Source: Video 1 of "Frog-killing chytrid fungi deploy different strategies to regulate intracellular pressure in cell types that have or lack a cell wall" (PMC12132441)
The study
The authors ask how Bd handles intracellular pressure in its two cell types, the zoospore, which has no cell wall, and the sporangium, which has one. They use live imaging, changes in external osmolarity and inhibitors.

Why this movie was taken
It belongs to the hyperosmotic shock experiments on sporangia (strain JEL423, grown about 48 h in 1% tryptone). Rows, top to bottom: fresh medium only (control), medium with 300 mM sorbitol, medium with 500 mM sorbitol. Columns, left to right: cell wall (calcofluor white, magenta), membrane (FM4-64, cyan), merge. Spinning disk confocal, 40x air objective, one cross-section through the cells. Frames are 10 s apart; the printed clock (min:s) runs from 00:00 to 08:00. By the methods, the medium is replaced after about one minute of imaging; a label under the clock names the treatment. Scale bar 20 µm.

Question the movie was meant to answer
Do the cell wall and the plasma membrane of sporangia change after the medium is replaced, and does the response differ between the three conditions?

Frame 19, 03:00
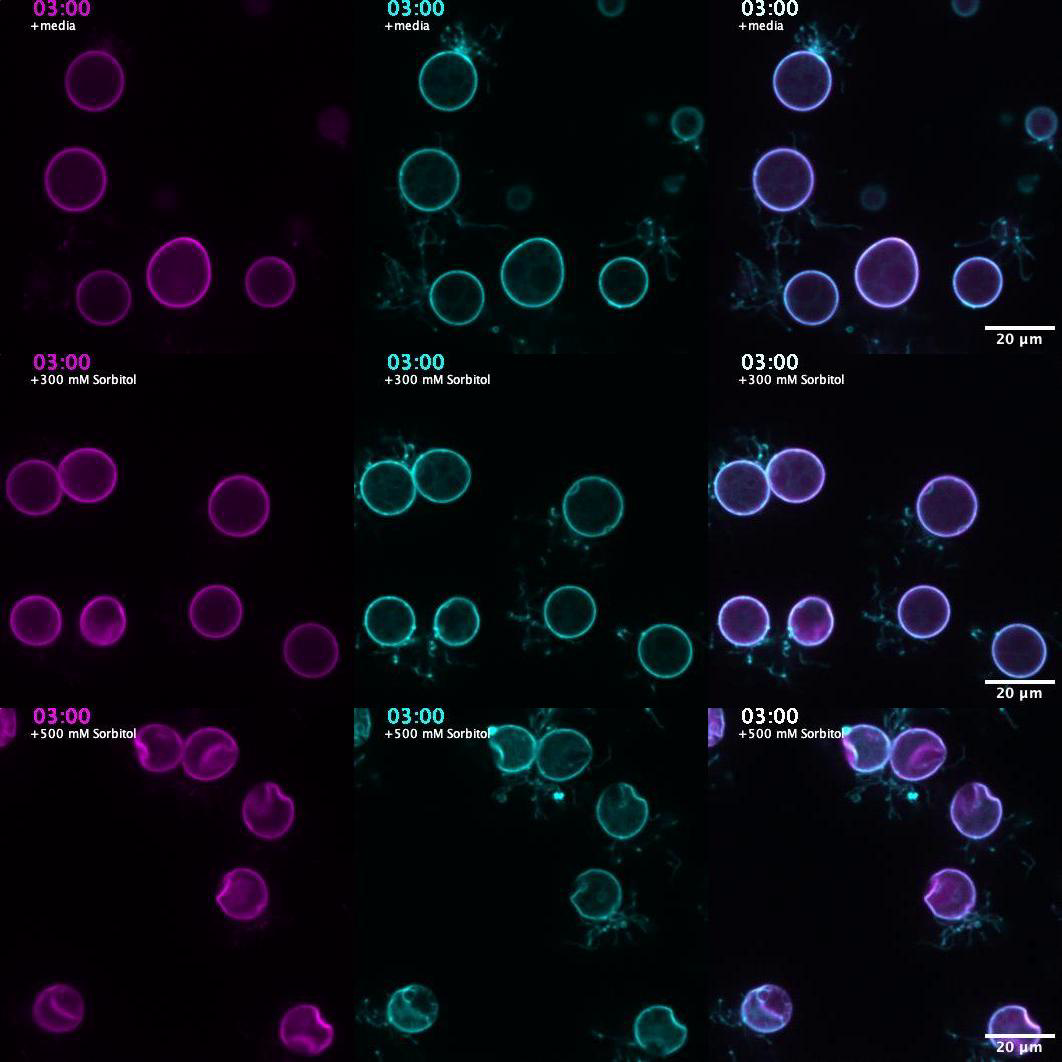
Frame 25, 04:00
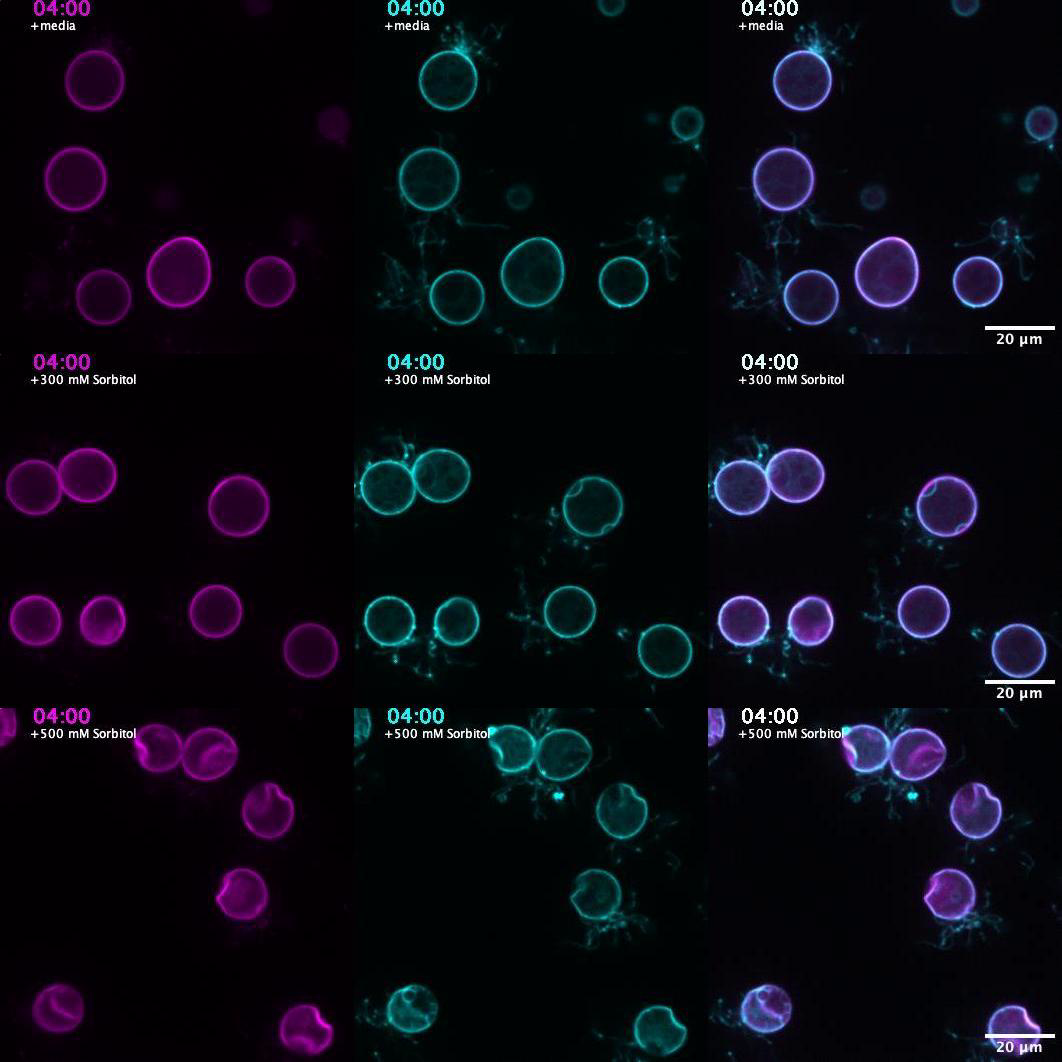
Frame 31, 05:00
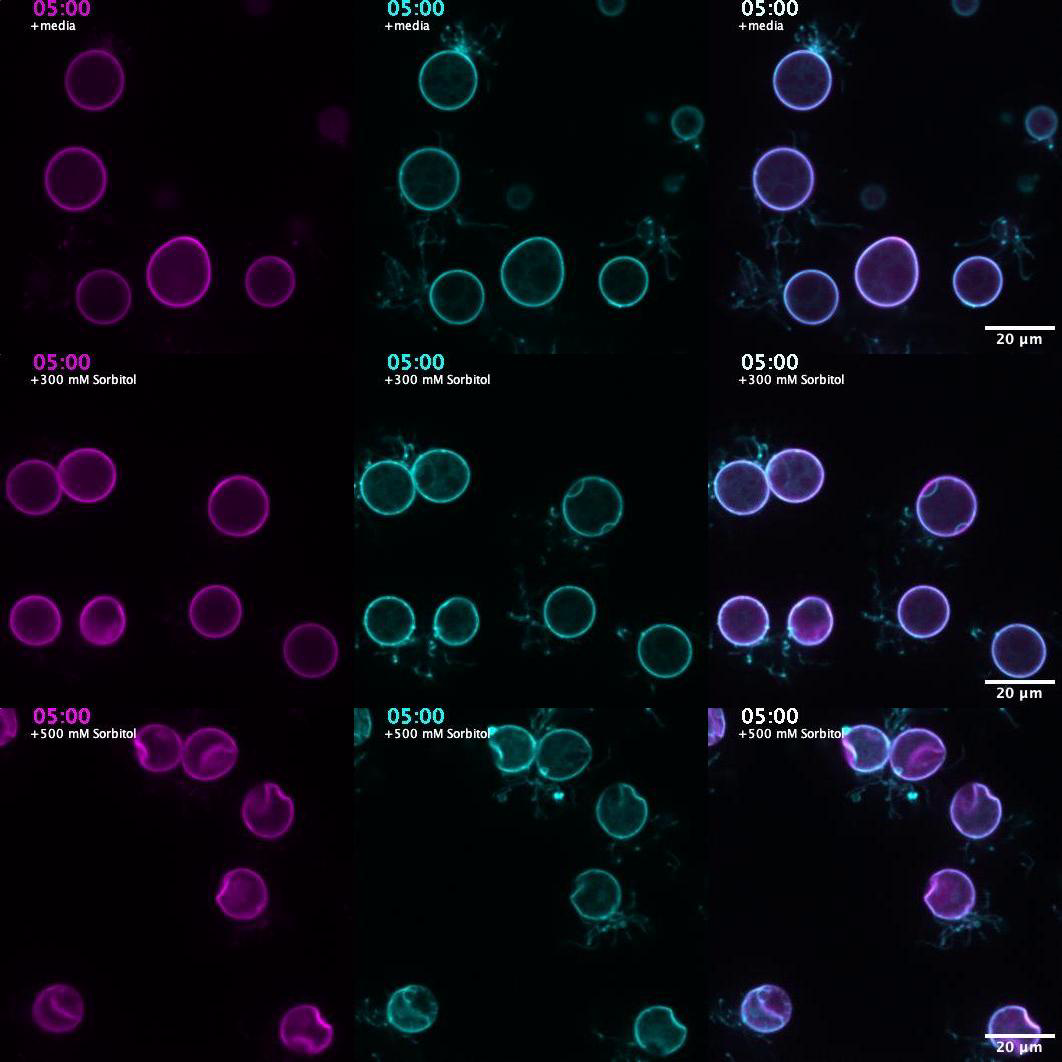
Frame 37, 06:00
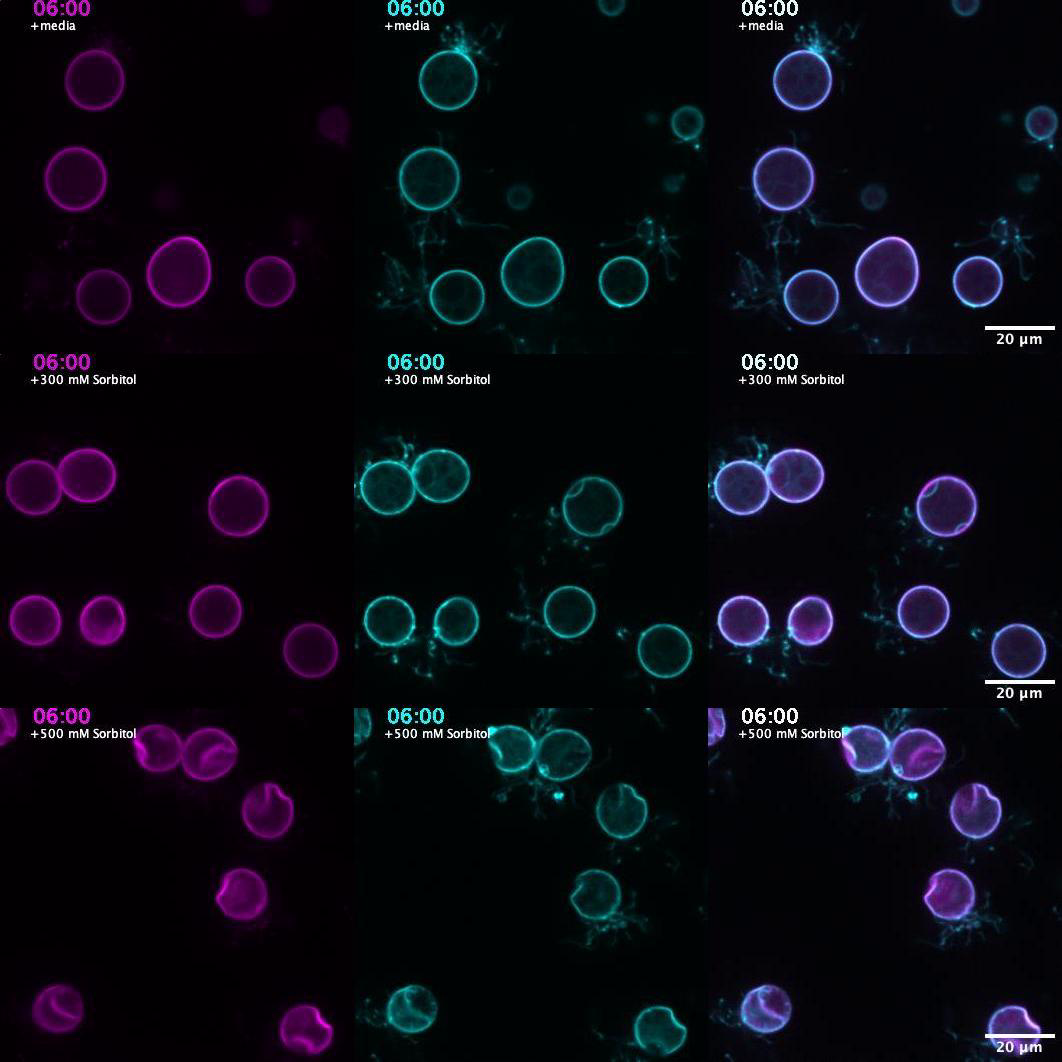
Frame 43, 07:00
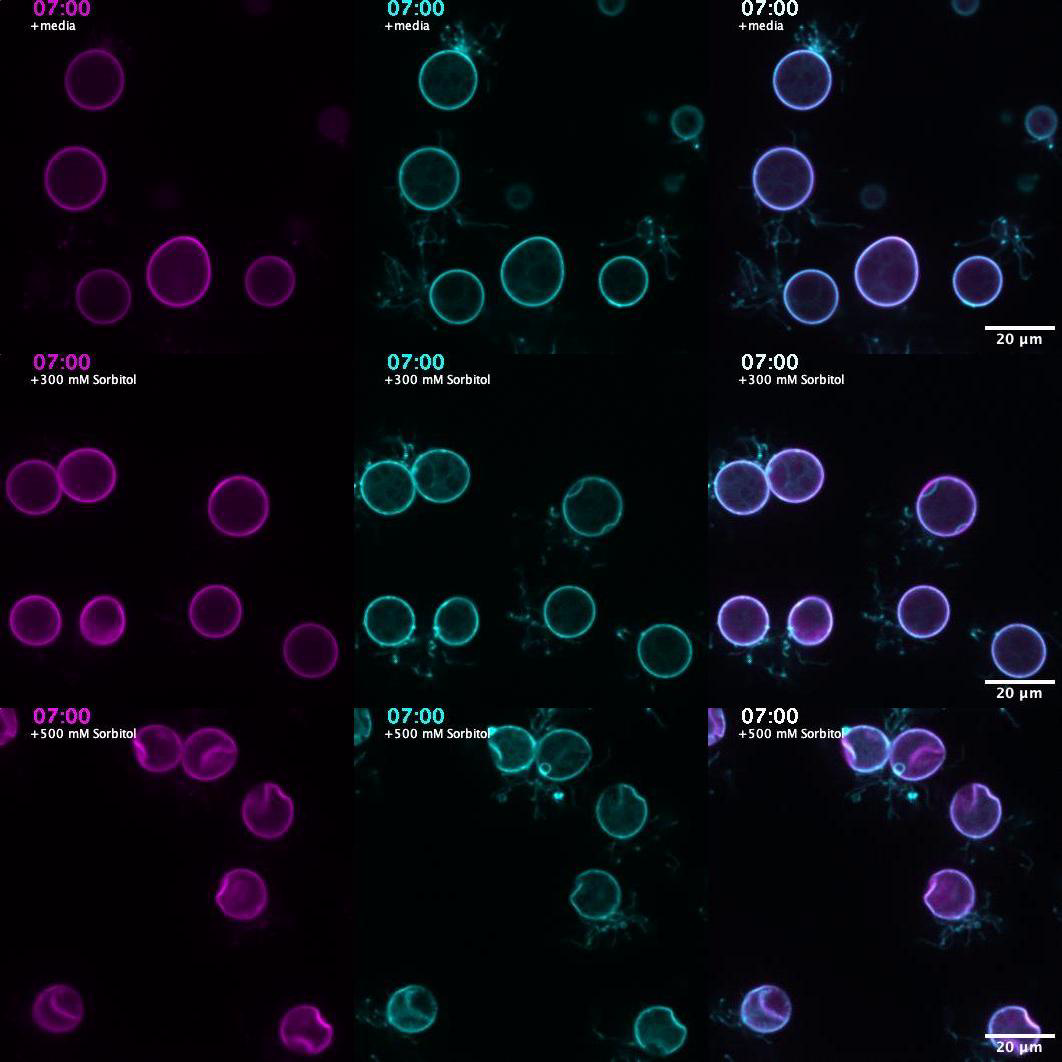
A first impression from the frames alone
Internal membrane outlines become clearer in a smooth, undented sporangium after mild shock. Seen: before treatment this cell's interior is faint and mottled, with slightly darker rounded areas. After sorbitol, thin FM4-64 lines outlining rounded compartments become easier to follow from about 02:40 to 04:30. By 06:10 to 08:00 a branched line crosses the interior in the merge. The wall stays round and no matching calcofluor line is evident. The notes described only surface pockets and missed this. Inference: a cell with no buckling or peeling may take up the shock internally, by vacuole fusion, swelling or repositioning, or by drawing surplus plasma membrane inward. FM4-64 endocytosis labelling existing vacuoles, early zoospore cleavage, or a slightly shifted section in a smaller cell are live alternatives. The largest control cell also shows faint dark rounded areas, so time-dependent dye uptake must be excluded.

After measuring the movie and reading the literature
One shocked fungal cell takes up extra dye
After a mild osmotic shock, one chytrid cell of seven became almost twice as bright inside with a membrane dye, more than its shrinkage explains, which made compartments it already had easier to see; why is untested.

What cannot be tested here comes first. There is no z-stack, viability dye, endocytosis block or second affected cell, so the cause is open. What follows describes one sporangium of seven at 300 mM sorbitol.

The first reader saw something real. The right-hand cell of the touching pair does show clearer internal membrane lines after sorbitol, while its wall stays round. The question is whether the inside reorganised or became brighter.

Water loss should concentrate whatever lies inside. In the other sixteen measured cells the FM4-64 gain fits the inverse cube of the radius change (product 1.01 +/- 0.05), although dented 500 mM cells make that fit less clean. The target shrinks like its neighbours, to 85% of its area, but brightens 1.92-fold, a 1.5-fold excess. No control does so. One dented 500 mM cell briefly reaches 1.25, together with a wall-channel excess that the target lacks.

Timing separates two phases. Until frame 15 the target follows the rule. From about frame 16 to 31 its signal climbs at constant size, then levels off and slightly falls. By frames 31-37 the excess is even across radius and quadrants. A bright patch near the neighbouring cell comes and goes in the same interval and resembles the peeling pockets of the large cell in the field. The evenness gives no support for that patch as the entry point.

The compartments are not new. The pattern before shock predicts the late one at r=0.82, against at most 0.52 for rotated copies, and the arc was already 1.25 times its flanks. Contrast grew in step with mean brightness. Fusion, swelling or cleavage is not needed, although the correlation dips to 0.71 midway and compression blocks hide small changes.

My inference is that extra FM4-64, present in the treatment solution, partitioned into existing inner membranes, through a brief leak or uptake of slack membrane. An out-of-plane fold is less likely, since it should be local and hazy; but even the dark regions gained signal, so some haze may contribute.

Figure 1C shows this field but marks another cell, and the paper scores only shrinkage and delamination. More internal FM4-64 after hyperosmotic stress is known in Arabidopsis, and sorbitol increases membrane invaginations in fungal hyphae. At most this is a new case of a known kind. The one other sporangium movie lacks a membrane channel, so repetition is untested.

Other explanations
- Shrinkage concentration and display scaling: fits the 16 other cells, leaves a 1.5-fold excess here. Caution: R^3 uses one cross-section, and the 500 mM cells are dented, so their match to the rule may be partly coincidental. Rejected as the whole cause.
- Dye loading or drift with time: 0 of 5 controls (x0.97-1.08). Rejected as a field-wide effect; a 300 mM mock field does not exist.
- Focus shift or membrane folded above or below the plane: the excess is even across radius and quadrants, contrast scales with mean, and calcofluor shows no excess, whereas the dented 500 mM cell h_R shows all the opposite signs. Not excluded without z-stacks; about 15%.
- Plasma membrane delamination at the contact: likely for the transient patch, which resembles the large neighbour's shrinking pockets. Does not explain the cell-wide rise (that neighbour's excess is 1.04).
- Fusion, swelling or new large compartments: pattern precedes shock (r=0.82). About 7%; slight reshaping remains possible.
- Early zoospore cleavage: a few large fixed compartments, no repeated cells. About 5%; no nuclear stain.
- Dying, permeable cell: compartments persist and the rise stops; untested, and overlaps the leak reading. The remainder, about 8%, is unassigned.

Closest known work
Nearest: PMC8621756 (opened), Arabidopsis roots, internal FM4-64 up 18.6% and 40.3% at 0.15 and 0.3 M mannitol, partly clathrin-dependent. Same: more internal FM4-64 after hyperosmotic stress. Differs: plant, population effect, no volume normalisation in the passages read. What is left as new: only a delayed excess beyond concentration in one chytrid sporangium out of seven.
- PMC12132441 / PMC12818911 (source, opened in part): shrinkage and delamination, no interior signal.
- PMC9781077 (opened): sorbitol increases plasma membrane macroinvaginations in basidiomycete hyphae with an FM4-64 analog; label passes to tonoplasts. Same: fungal hyperosmotic membrane remodelling. Differs: hyphae, no delayed whole-cell rise.
- PMC9282455 (opened): sorbitol drives yeast vacuole fission; the target keeps its compartments.
- PMC9781751 (opened): propidium entry in yeast after hyper- then hypo-osmotic stress; a lead for the leak reading only.
- PMC11974727, PMC8887899 (opened): FM-stained chytrid cellularization and endomembranes; no osmotic-shock FM test in the passages read.

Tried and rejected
- First tracker started several cells off-centre; redone. One control (c_e) still has a tracking step in frames 1-6 (pre/pre r 0.57; R x1.014), so its radius is less certain.
- Raw texture SD: inflated by pockets and dents.
- Out-of-plane dent: interior calcofluor rises x1.53-2.38 in dented 500 mM cells, x1.14 in the target.
- New compartments: pattern correlation with rotation and other-cell nulls. Pattern persistence in other cells varies (r 0.48-0.95).
- Contact patch as dye source: no gradient at frames 31-37, so dropped.
- Video 2: no membrane channel. Videos 3-5 not opened: zoospores.

